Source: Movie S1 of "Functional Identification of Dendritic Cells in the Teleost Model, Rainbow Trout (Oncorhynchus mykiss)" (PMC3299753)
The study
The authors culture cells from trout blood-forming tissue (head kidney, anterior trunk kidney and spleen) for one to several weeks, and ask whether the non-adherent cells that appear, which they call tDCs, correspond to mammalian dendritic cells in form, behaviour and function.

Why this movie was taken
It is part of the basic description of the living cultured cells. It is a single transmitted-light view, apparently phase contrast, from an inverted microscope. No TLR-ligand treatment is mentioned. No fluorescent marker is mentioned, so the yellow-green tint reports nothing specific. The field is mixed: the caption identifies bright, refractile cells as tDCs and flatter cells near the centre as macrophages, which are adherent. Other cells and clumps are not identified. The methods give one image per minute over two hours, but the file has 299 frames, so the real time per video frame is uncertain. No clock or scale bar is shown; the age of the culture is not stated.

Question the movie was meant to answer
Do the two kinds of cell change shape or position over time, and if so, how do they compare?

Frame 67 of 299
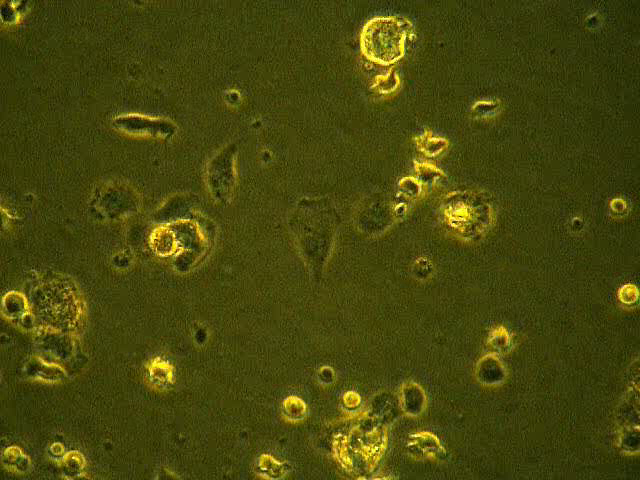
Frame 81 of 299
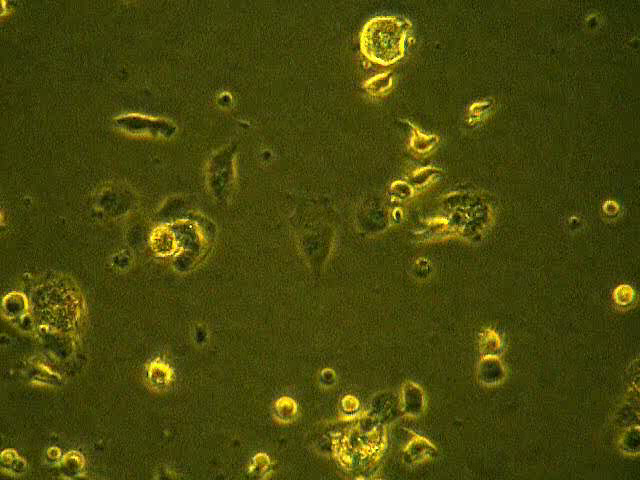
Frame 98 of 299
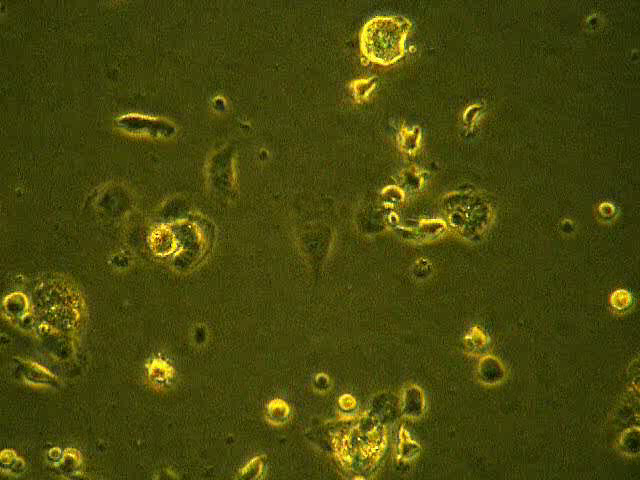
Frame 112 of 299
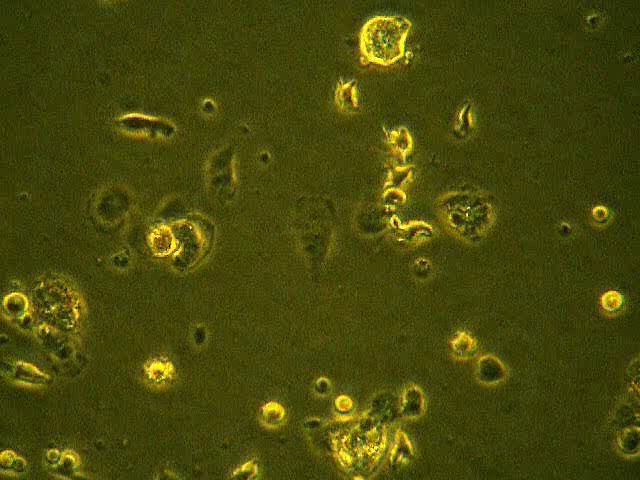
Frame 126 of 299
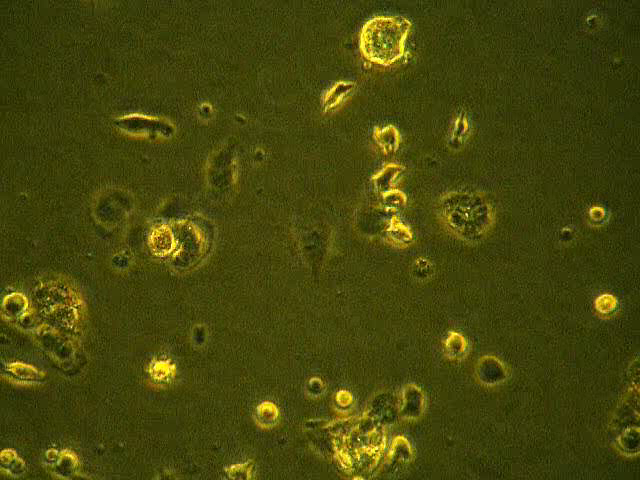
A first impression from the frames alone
Small round bodies move along the large cell's edge, then leave in a spaced row. Seen: one small ring lies at the lower side of the large cell by about frame 67. By about 111-126 there is one on each side. By about 188-216 both lie beneath the cell, and from about 230 two, then three, small bodies trail away in a row in the drift direction. The notes do not describe this. Inference: the cell may be releasing blebs or vesicles, possibly along a thread too thin to see, like the beaded processes known from dying monocytes. They could instead be drifting debris caught on the cell and released, or fragments left by the tDC that had rested there. The regular row and staged release make simple debris less satisfying, but the origin of each body is not seen.

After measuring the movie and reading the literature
Small fragments slide round a cell, then trail
On one large trout cell, at least three tiny bodies end up trailing in a short row; one was there from the start and two came from another place, so the row is probably a chance meeting in drifting fluid, not beads shed along one thread.

First, the limits. This is 1 cell in 1 film, with no repeat. Membrane origin, cell death, fluid flow and a hidden thread cannot be tested. One test went against part of my reading: the shared vertical jitter of B2 and B3 is no greater than chance tracking gives.

Small round bodies do sit beside the large cell and do end in a short row, but they are not a sequence released along one path.

The lower-left ring, B1, is in place at frame 2 and holds its position on the rim until about frame 225. B2 first resolves at about frames 36-40 on the right flank, inside beaded material between the large cell and a departing tDC. It slides round the underside and meets B1 at about frame 225. A smaller bead, B3, is seen beside it at intervals and separates visibly from about 229. The row forms as B2 and B3 pass B1. B1-B2 spacing wanders between about 12 and 20 pixels, and the line bends at the end.

Most mobile objects go left: 6 of 6 chosen by hand, and 27 of 32 and 22 of 25 unselected moving tracks in two windows. B2's slide follows that direction, so shared drift is the simplest cause; flow is inferred. Against simple drift, all three bodies lag the one nearby speck, and B2's speed on the rim varies sixfold. Something holds them back.

For a thread joining all bodies, jitter should be shared. B2-B3 correlate in x at 0.78, above all 15 synthetic independent pairs (maximum 0.56), and in both halves. In y, 0.45 falls below the synthetic maximum of 0.68. B1 shares none over the whole window. Thus 1 of 3 pairs looks linked, in one axis; a slack thread is not excluded.

The stated refutation, every body entering from elsewhere, is not met: B2 resolves on the spot. B1's origin precedes the film. Shedding by the large cell remains possible, especially for B2 and B3, though its area is roughly level from frame 120.

The paper's passages and five figures viewed do not mention this. Beaded apoptopodia differ in visible threads, length and simultaneous outgrowth. Vesicles on retraction fibres and monocyte tethers are looser likenesses for B2/B3.

Conclusion: probably ordinary blebs or fragments moved by drift. The one open point is whether B2/B3 came from a strip stretched between separating cells. Low interest.

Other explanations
A. The large cell sheds the bodies itself, one at a time: about 20% for all of them; it may well be the source of B2/B3, which overlaps the best reading. For: B1 is on its rim from the start, B2 appears by a flap, and the right outline turns concave by about frame 90-100. Against: no neck seen; segmented area stays within about 2,600-2,870 px from frame 120 apart from 2,572 at frame 299, and the earlier fall from about 3,300 may be the attached tDC or flap.
B. One beaded thread joins all bodies: about 5%. For: B2-B3 share x jitter in 1 of 3 pairs. Against: the other 2 of 3 pairs do not over the whole window; no thread seen; uneven spacing. A slack thread would not have to transmit jitter, so it is not excluded. A membrane link between B2 and B3 alone: about 40%, against simple sticking.
C. Debris from elsewhere brushing past: about 10%, mainly for B1. For: one free speck passes below the cell and B1's origin precedes the film. Against: B2 resolves on the spot.
D. Compression or focus artefact: under 2%; rings persist with independent motion.

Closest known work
PMC4490561 (opened by keyword), the nearest to the first reader's idea: dying THP-1 monocytes put out several thin beaded protrusions, rapidly and at once, up to eight cell lengths, and beads shear off. Same: round bodies beside a leukocyte-like cell. Differs: no thread visible here, row short, B1 separate, death untested.
PMC11473597 (opened by keyword): migrasomes and retractosomes on retraction fibres behind migrating cells. Same: beaded material beside a departing cell. Differs: no marker or size scale; bodies slide on another cell.
PMC3656870 (opened by keyword): AFM shows THP-1 monocytes forming long membrane tethers to immobilized VCAM-1 on detachment. Same: tethers on separation. Differs: coated surface, not a cell partner, and no vesicle formation in the passages read.
PMC10757702, PMC7686242 (abstracts only): vesicles isolated from trout cell lines and from salmon monocyte-like and macrophage-like cells. PMC7956485 (abstract only): trogocytosis review, an analogy.
Left as new: one film view of B2 resolving beside a departing trout tDC; the mechanism is a guess.

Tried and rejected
Template tracking of B2 locked onto the bright rim; replaced by waypoint-guided peak tracking with overlay and a polar kymograph. Positions therefore depend partly on hand-set waypoints, and B2's point at frame 228 is uncertain because B3 is close. The y-axis jitter claim is dropped after the synthetic control. Area before frame 120 is confounded by the attached tDC and flap. Dots near a central macrophage, frames 260-298, are not counted as a repeat. Unselected tracks in a check include some noise. Real times and micrometre sizes were not attempted (no clock or scale bar).

